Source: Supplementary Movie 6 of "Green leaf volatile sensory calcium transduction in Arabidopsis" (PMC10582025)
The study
The authors expose intact Arabidopsis plants to volatiles from damaged plants, or to single pure volatiles, and image cytosolic calcium in the leaves in real time.

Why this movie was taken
It is part of a test of individual volatiles (five green leaf volatiles, three terpenes and methyl jasmonate). The one used here is (E)-2-hexenal (E-2-HAL). A plant about two weeks old expresses the calcium sensor GCaMP3 (green, brighter when cytosolic calcium rises). It is viewed by wide-field fluorescence imaging, as a single panel. At 0 s, 10 µl of solution (3.0 M stock in DMSO) was put in a cut plastic tube 5 mm from the tip of leaf 1, so the volatile reaches the leaf through the air. The tube and leaf parts are not labelled in the frames. The printed clock runs from 0 to 1198 s (about 20 min). No scale bar is visible in the frames seen.

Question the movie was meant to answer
Does cytosolic calcium change in the leaf after exposure to E-2-HAL, and if so when, where and for how long?

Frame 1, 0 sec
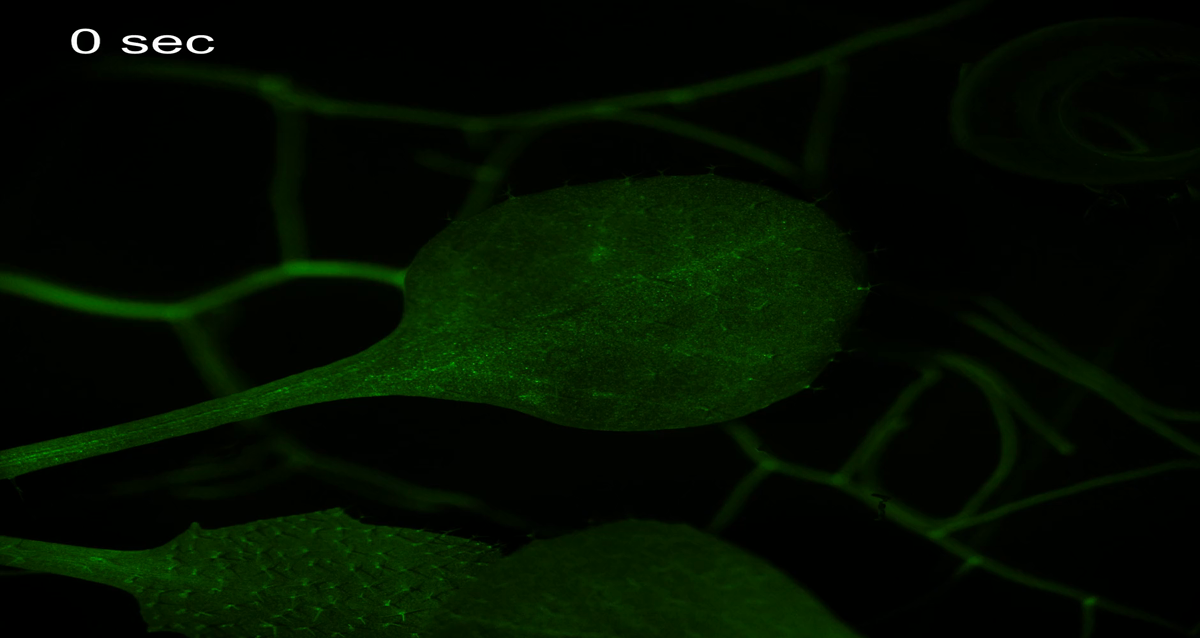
The leaf is at or near rest, with cytosolic calcium apparently low across most of the blade. GCaMP3 joins a circularly permuted GFP to calmodulin and a calmodulin-binding peptide, so it brightens when calcium binds. Plant cells normally hold cytosolic calcium near 100 nM by pumping it into the wall space, vacuole and ER, and opening channels lets it flood back in as a signal.

The central leaf, with its petiole and sparse marginal trichomes, is probably leaf 1, since its tip points toward a faint ring that could be the tube. A hairier, probably younger leaf and another blade lie nearby, and the blurred branching strands are probably roots.

E-2-HAL is a six-carbon aldehyde that damaged leaves make from membrane fatty acids. Here it must evaporate, diffuse to an intact leaf and enter, probably through stomata or cuticle, so the test is whether the chemical alone triggers calcium entry without a wound.

GCaMP3 is dim over the blade, with brighter speckles along the central axis, at the blade base and in the petiole. These may reflect local calcium, but uneven sensor expression, tissue thickness or autofluorescence would look the same in one frame, so this serves as the baseline.

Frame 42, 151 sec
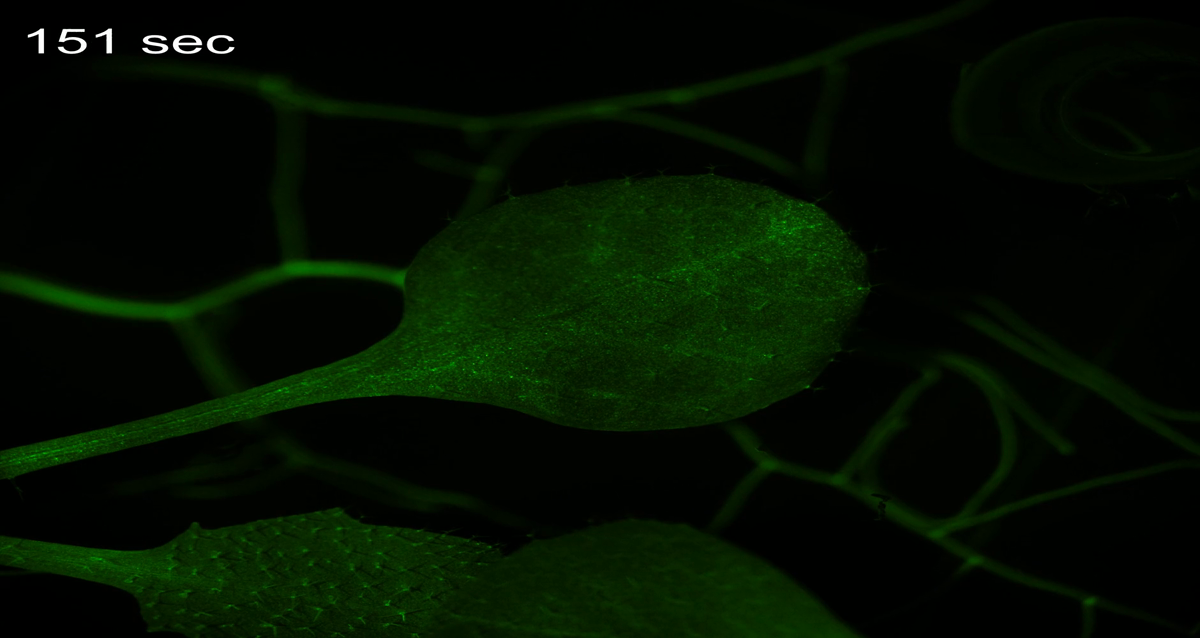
Cells at the leaf tip have begun to raise cytosolic calcium, and the patch lies on the side of the tip nearest the ring, which supports the guess that the ring is the tube. GCaMP3 there stays at baseline through about 99 s, brightens faintly by 125 s and clearly by 151 s, while the rest of the blade, the petiole and the neighbouring leaves hold steady.

A small molecule should diffuse 5 mm through still air in seconds, so the roughly two-minute lag probably reflects evaporation, entry through stomata or cuticle, and build-up to a triggering dose. As a reactive aldehyde, E-2-HAL may modify proteins or disturb membranes and so open calcium channels, but the movie cannot identify the channel or the responding cell type. It also lacks a DMSO-only comparison.

The speckles along the axis and blade base barely change, so they are more likely uneven sensor expression or autofluorescence than calcium signals.

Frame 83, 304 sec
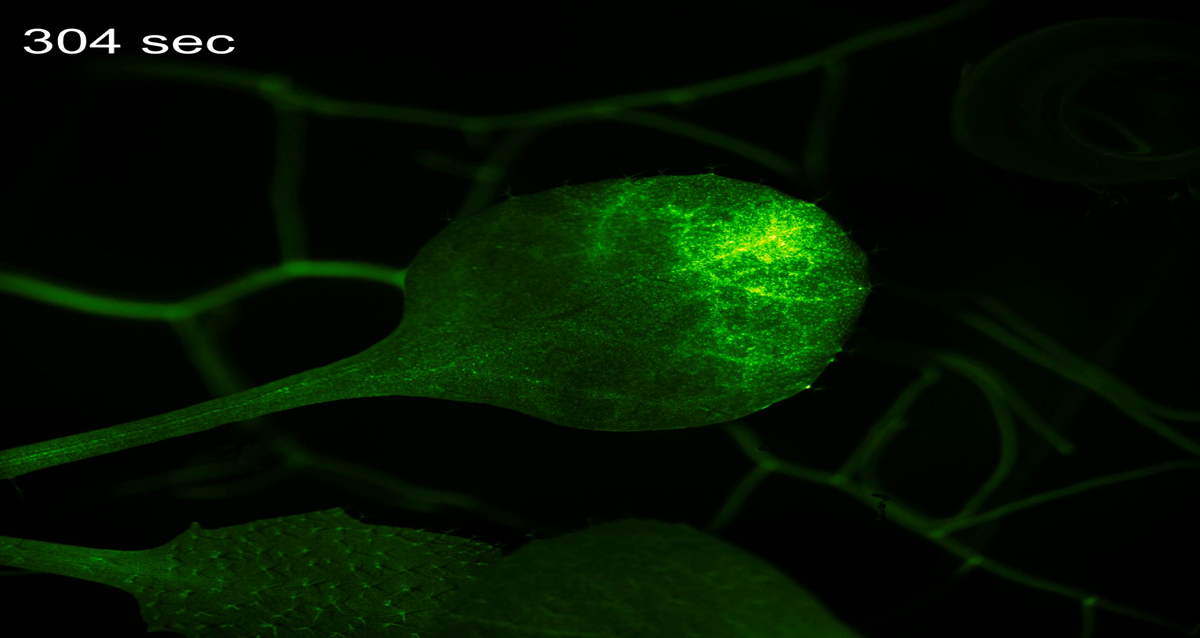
Cells across roughly the distal half of the leaf are now raising cytosolic calcium, and the tip cells that responded first remain high. GCaMP3 has already crossed the tip to the opposite margin by about 160 to 200 s while the original focus keeps intensifying, and from 203 to 304 s the response moves steadily back toward the base. The focus has not dimmed, so calcium entry there probably still outpaces removal by pumps, as a continuing volatile supply would allow.

The edge of the response is slanted: on the side facing the presumed tube it runs about a third of a blade length ahead of the opposite side. Cells therefore respond in order of their distance from the source rather than along the midrib, as expected if volatile arriving through the air sets the timing.

The signal is strongest along branching, vein-like lines, which rise several-fold from a starting level only slightly above the tissue between them. Higher sensor expression alone is therefore a poor explanation, and vein-associated cells probably respond more or sooner. A separate arc near the tube-side margin also brightens ahead of the main bright patch. Uneven volatile uptake or cell-to-cell relay could explain this.

The petiole and neighbouring leaves show no rise. In wounded Arabidopsis, calcium waves can reach other leaves within minutes, but here the response is confined to the exposed blade, favouring local action of the volatile.

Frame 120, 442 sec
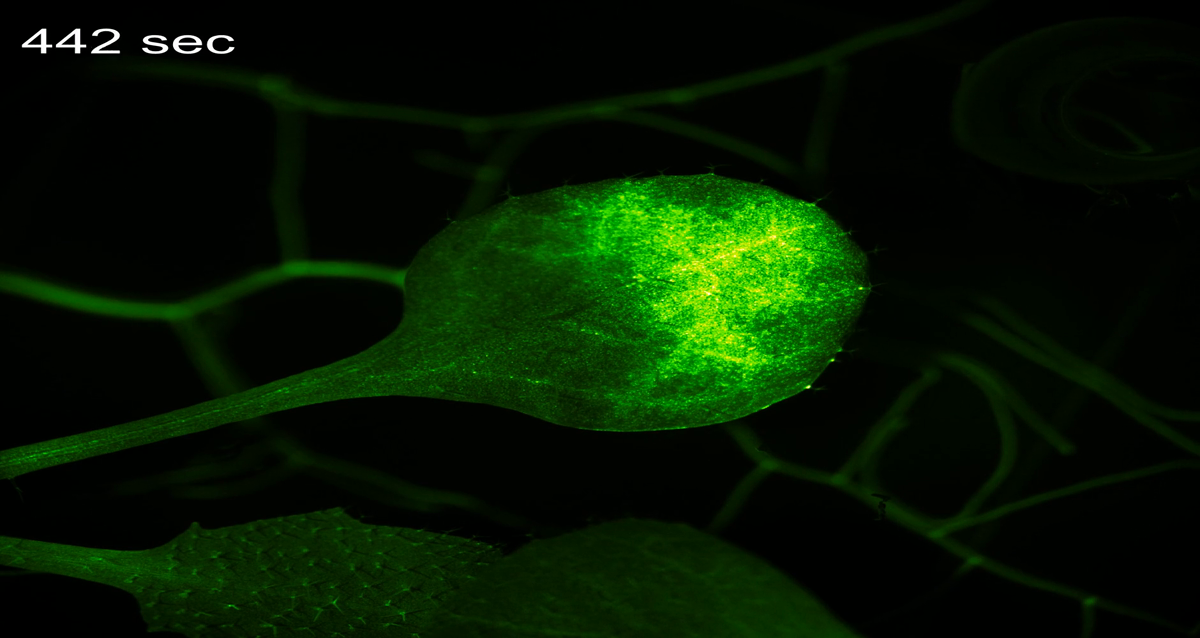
Cells between the veins are now joining the calcium response, turning a branching pattern into a nearly continuous patch over much of the distal half. GCaMP3 intensifies gradually from 304 to 398 s, and by 420 to 442 s the brightest zone runs from the original focus across the midline toward the opposite margin. The vein contrast was therefore partly a matter of timing, not just fixed sensor expression. The newly responding cells are probably largely mesophyll, but single cells cannot be resolved here.

The response is also entering the basal half. Weakly raised tissue now covers about three quarters of the blade, against about half at 304 s. The tube-side flank has nearly doubled its signal, the opposite flank follows closely, and the marginal arc merges with the main patch. Tissue around the basal midrib lags behind both flanks, so the signal is not simply running down the main vein.

If the blade is 5 to 10 mm long, which is a guess without a scale bar, the edge moves at roughly 10 to 20 µm per second. Wound waves along Arabidopsis veins travel at about 100 to 500 µm per second, but local wound waves begin near 8 µm per second (PMC9586480). This argues against a vein-borne wave but allows either cells reaching their own volatile threshold or a local relay. The original focus stays high, and the petiole and hairier leaf show no clear rise.

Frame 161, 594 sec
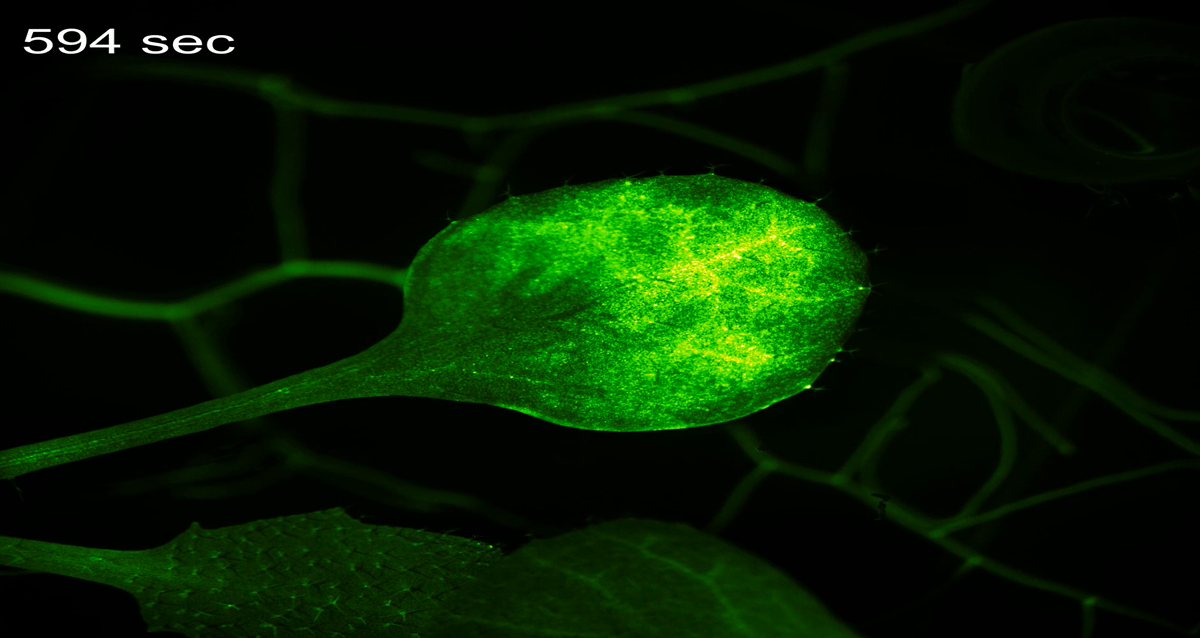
Calcium entry surges through the basal half of the leaf, while some tissue that responded early begins to recover. GCaMP3 on both flanks, already rising at 442 s, nearly doubles again and peaks at about 580 s, the tube-side flank higher than the opposite one. Raised tissue now covers about nine tenths of the blade. Cells around the basal midrib lag and the petiole stays low, so the response does not simply run down the main vein toward the stem. Uneven volatile uptake, or thicker, less responsive midrib tissue, could explain this.

In the distal half, some islands between veins, mainly on the tube side, dim by about a quarter after about 490 s while vein-like lines stay bright. Pumps there are probably overtaking calcium entry, with vein-associated cells sustaining calcium longer.

The neighbouring rounded blade, still close to rest at 442 s, now responds along its veins first: they have risen by about half at 594 s, while the tissue between them has risen by about a fifth. Because each is compared with its own starting level, this is a real lead by vein-associated cells and not just more sensor there. At the exposed tip of the hairier leaf a faint rise begins from about 530 s. Volatile spreading through the air could reach both leaves directly; a signal through the plant is less likely with the petiole quiet, but not excluded.

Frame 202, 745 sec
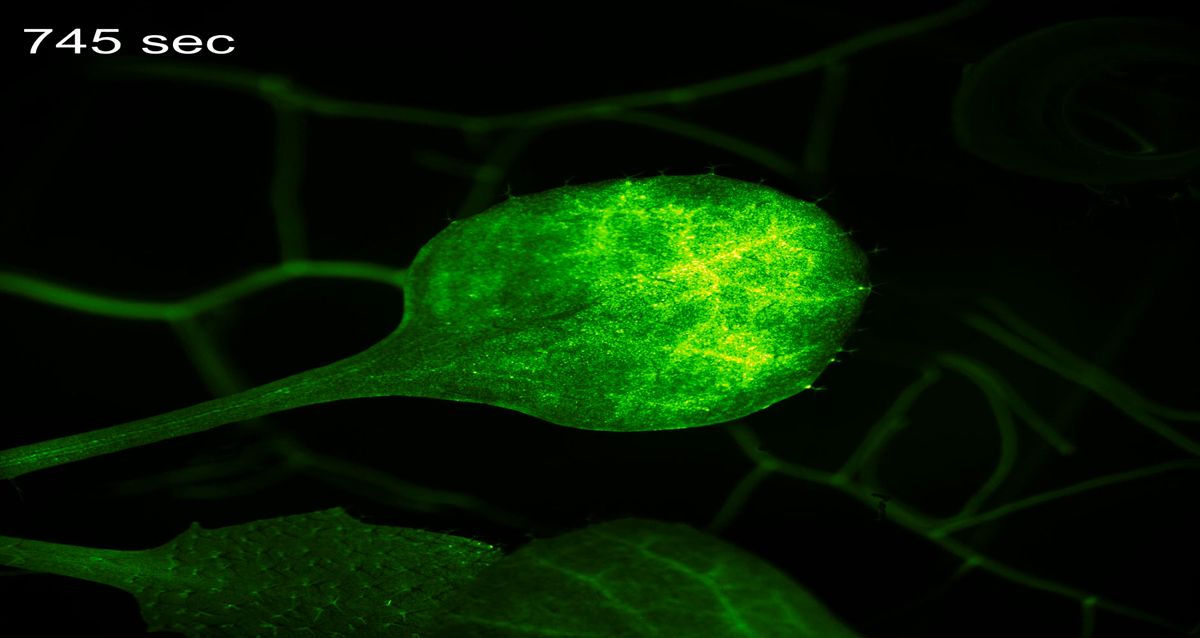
Calcium has now risen through almost the whole basal blade, while part of the tissue that responded earlier recovers. GCaMP3 around the basal midrib and in the tube-side basal corner, climbing slowly since before 594 s, continues upward, so the dark wedge there shrinks. These late cells reach only about twice their resting signal, against about five times in the distal half, probably because they receive less volatile or respond less.

Meanwhile the tube-side flank loses about a fifth of its peak signal and patches near the opposite distal margin dim, as expected if pumps are clearing calcium faster than it enters. In the distal half, a vein-like network stays bright between dimmer islands, over ten minutes after the first rise nearby. The islands reach their lowest level near 650 s and have begun to brighten again, so recovery there is already giving way to renewed entry. Continued volatile supply could sustain this, but slower calcium removal could also contribute.

The neighbouring rounded blade keeps rising gradually, its veins now at about twice their resting signal and still ahead of the tissue between them. The hairier leaf responds too: cells along its exposed tip and margin have brightened by well over half, while the rest of that blade stays at rest. With no wave along most of leaf 1's petiole, spread of E-2-HAL through the air remains the likelier cause.

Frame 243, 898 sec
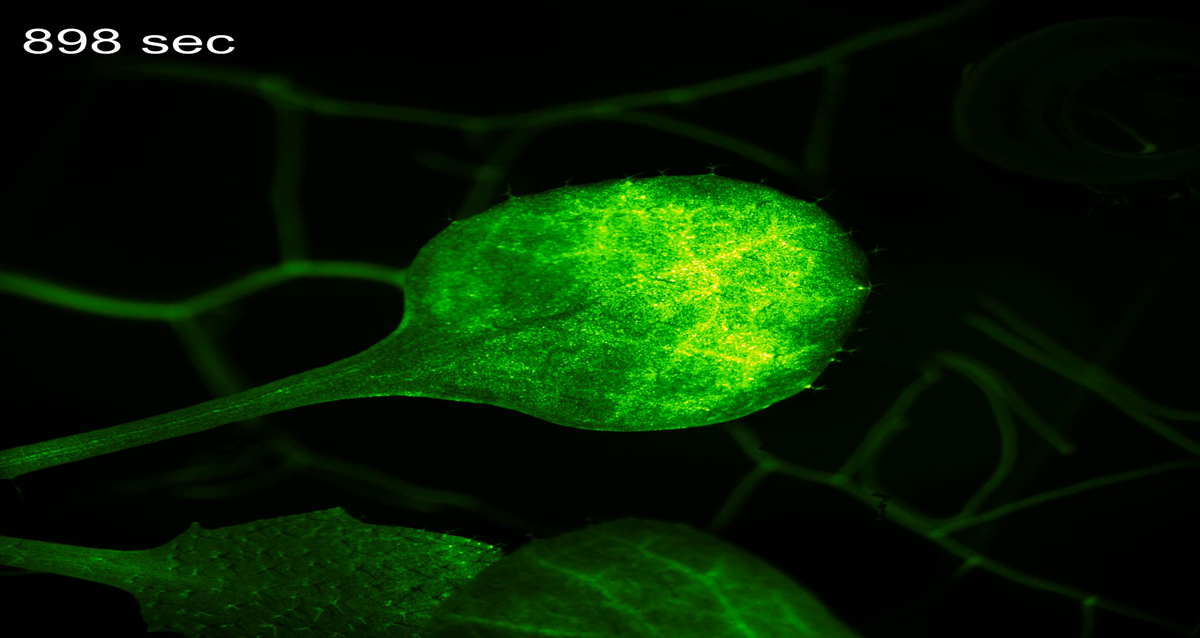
Cells over most of leaf 1 are raising calcium again, or losing ground to renewed entry. GCaMP3 keeps refilling the dimmer islands between distal veins, which regain nearly all the signal they had lost. The distal recovery described earlier was therefore only partial and temporary. Continued E-2-HAL uptake could reopen entry pathways faster than pumps clear calcium; a high dose of this reactive aldehyde might also impair pumps or membranes, which this movie cannot test.

The basal half does not recover either. Tissue near the blade base rises by about another tenth, and the tube-side flank turns upward again after about 850 s. Only scattered patches on the flank opposite the tube dim slightly, so a boundary with the brighter distal half remains mainly because distal cells have gained more. The original focus at the tip stays high but is slightly below its peak.

The hairier leaf now responds strongly at its tip, where signal reaches more than twice its resting level by about 870 s, and the raised area extends back toward that leaf's base. The neighbouring rounded blade also continues to rise, especially between its veins. Leaf 1's petiole slowly brightens where it joins the blade but hardly changes farther toward the stem, so there is still no travelling wave.

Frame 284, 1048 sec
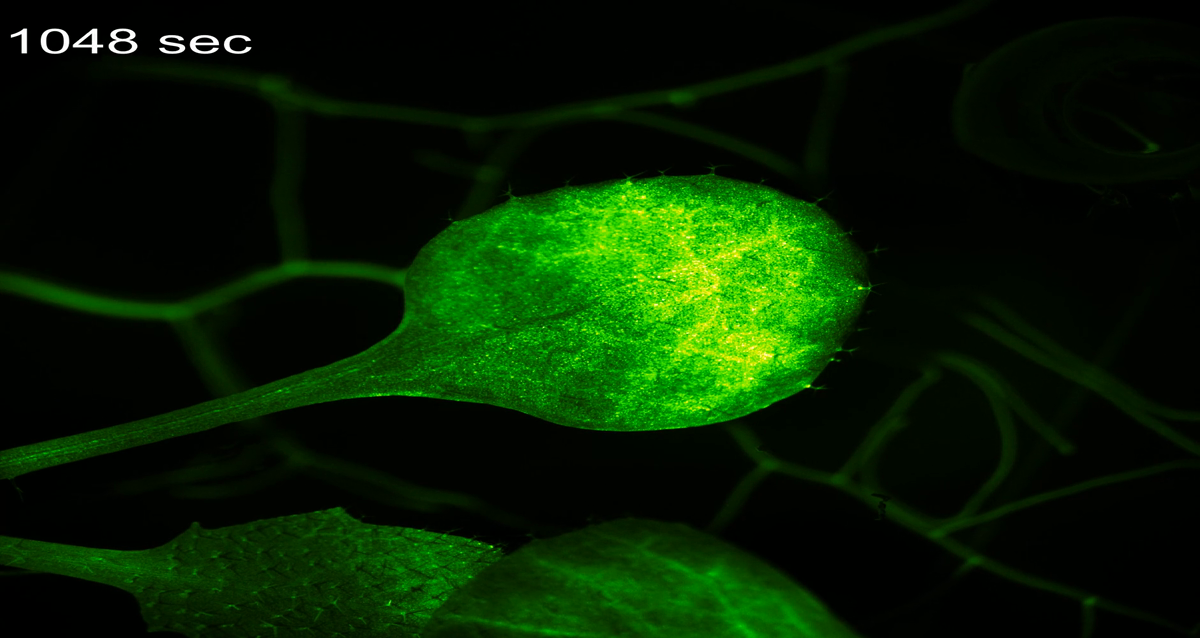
Cells near the tip of leaf 1, the first to respond, are now losing calcium signal, while the centre of the blade and the distal side away from the tube hold or gain. GCaMP3 at the original focus falls by about a tenth, much more than the slight fading of the roots, so bleaching at the rate seen in the roots would not account for it. These cells may be lowering calcium as local supply falls or channels desensitize, or losing sensor or function after the largest dose; the movie cannot separate these.

The islands between distal veins continue to fill, making the mid-blade more even. The basal half is nearly steady rather than recovering: the tube-side flank climbs by about a tenth, the opposite flank is level, and only small patches in the tube-side basal corner dim. Influx and removal are probably close to balance there, at a lower calcium level than in mid-blade.

In the neighbouring rounded blade, GCaMP3 rises by about a fifth between the veins and less along them, so the signal looks broader than the earlier vein network. In the hairier leaf, the raised zone advances from the tip toward the base, while the tip itself has levelled off. The petiole of leaf 1 carries no visible wave beyond its slow rise at the blade junction, so airborne exposure remains the likelier route.

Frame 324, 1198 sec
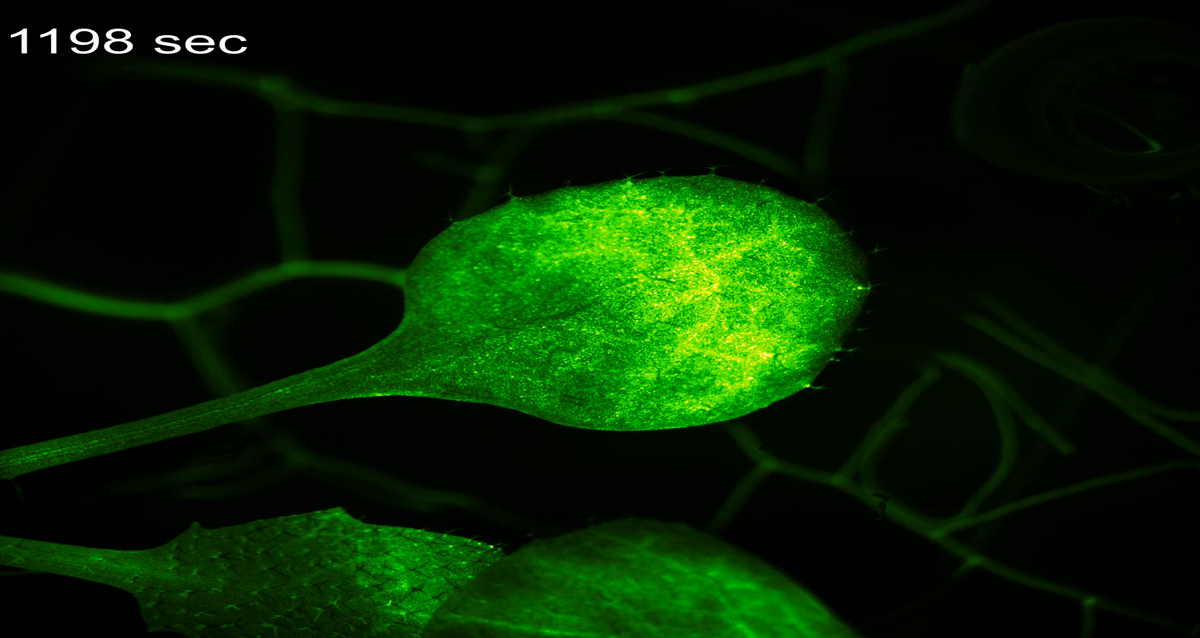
Calcium continues to rise over the basal half of leaf 1 while it falls at the tip that responded first. GCaMP3 increases by about a fifth on the tube-side flank, which now exceeds its earlier peak, and by about a tenth on the opposite flank, softening the boundary with the bright mid-blade. Around the basal midrib it is nearly level. Such a slow, broad rise suggests volatile still accumulating in the tissue, or pumps gradually failing under aldehyde stress, rather than a travelling wave. At the original focus the signal drops further, to about 70% of its peak yet still about four times its starting level. Recovery, desensitization or loss of sensor or function could explain that decline.

The hairier leaf now responds over about half of its visible blade, with the raised zone still advancing toward the base. Its trichomes stand out as dark branched silhouettes, because the cells beneath them brighten and the trichomes do not. In the rounded blade, signal between the veins nearly catches up with the veins. Most of leaf 1's petiole stays quiet, still favouring airborne exposure.

Overall, calcium rises at the exposed tip by about 115 to 125 s, reaches most of the blade by roughly 10 min, and has not returned to rest at 20 min. Without a DMSO-only or viability control, this movie alone cannot separate specific signalling from solvent effects or toxicity.

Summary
Cells of leaf 1 keep cytosolic calcium low with pumps, and airborne E-2-HAL appears to tip that balance toward entry. GCaMP3 stays near baseline for about 100 s, then brightens at the tip near the presumed tube by 115 to 125 s. By 304 s calcium is raised across roughly the distal half, strongest along vein-like lines; by 442 s across about three quarters of the blade, including both basal flanks; and by about 600 s across nine tenths, with tissue around the basal midrib last. The slanted edge follows distance from the tube, with the tube side ahead, which fits cells reaching a volatile threshold at different times, perhaps with local relay. Recovery is partial: some islands between distal veins dim from about 490 to 650 s and then refill, and the flanks dip after about 580 s, with the tube-side flank rising again from about 850 s. The original focus fades after about 900 s while mid-blade stays high. The rounded blade responds from about 440 to 500 s, veins first, and the hairier leaf from about 530 s at its tip, spreading toward its base. The petiole shows no wave, only a slow rise where it joins the blade.

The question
Yes, cytosolic calcium rises after E-2-HAL exposure. It begins at the tip by about 115 to 125 s (clear at 151 s), occupies the distal half at 304 s, enters the basal flanks by 442 s and covers most of the blade by about 600 s. It stays raised at 1198 s, so its full duration is unknown. The 0, 151, 304, 442, 594 and 1198 s frames show the sequence. The movie answers when and where clearly, but how long, and whether E-2-HAL is the cause, only partly. It has no DMSO-only comparison, a single-wavelength sensor limits judgement of amplitude, and responding cell types and toxicity cannot be resolved.

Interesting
First, the tip focus, brightest early, loses about 30% of its peak by 1198 s while mid-blade stays high. Roots fade only about 10%, so bleaching at that rate is not enough. Cells exposed first may recover, desensitize or lose function. In the same study's Z-3-hexenal film the tip also rises first and fades first. I am confident of the shift, not its cause. Ratiometric imaging, a second dose and a viability dye would test this.

Second, some distal islands between veins, and the tube-side flank, dim and then brighten again. Renewed uptake or failing pumps could explain this; I am sure of the pattern, unsure of the mechanism. Removing the volatile midway and testing calcium-pump mutants would separate these.

Third, in the rounded blade the veins lead the tissue between them by roughly 1.5 to 2.5 minutes, even relative to their own starting level. Vein-associated cells may be more sensitive or receive a signal first. In the same study's Z-3-hexenal films, sensors restricted to mesophyll or to vasculature both brighten, so both tissues can respond to a related volatile. Cell-type-specific sensors with E-2-HAL would test this.

Fourth, two neighbouring leaves brighten without a petiole wave, and the hairier one fills from its tip toward its base. Airborne exposure is likely: in the study's Z-3-hexenal film with leaf 1 enclosed apart from the plant, the other leaves stay flat. Enclosing leaf 1 during E-2-HAL exposure would test it here.

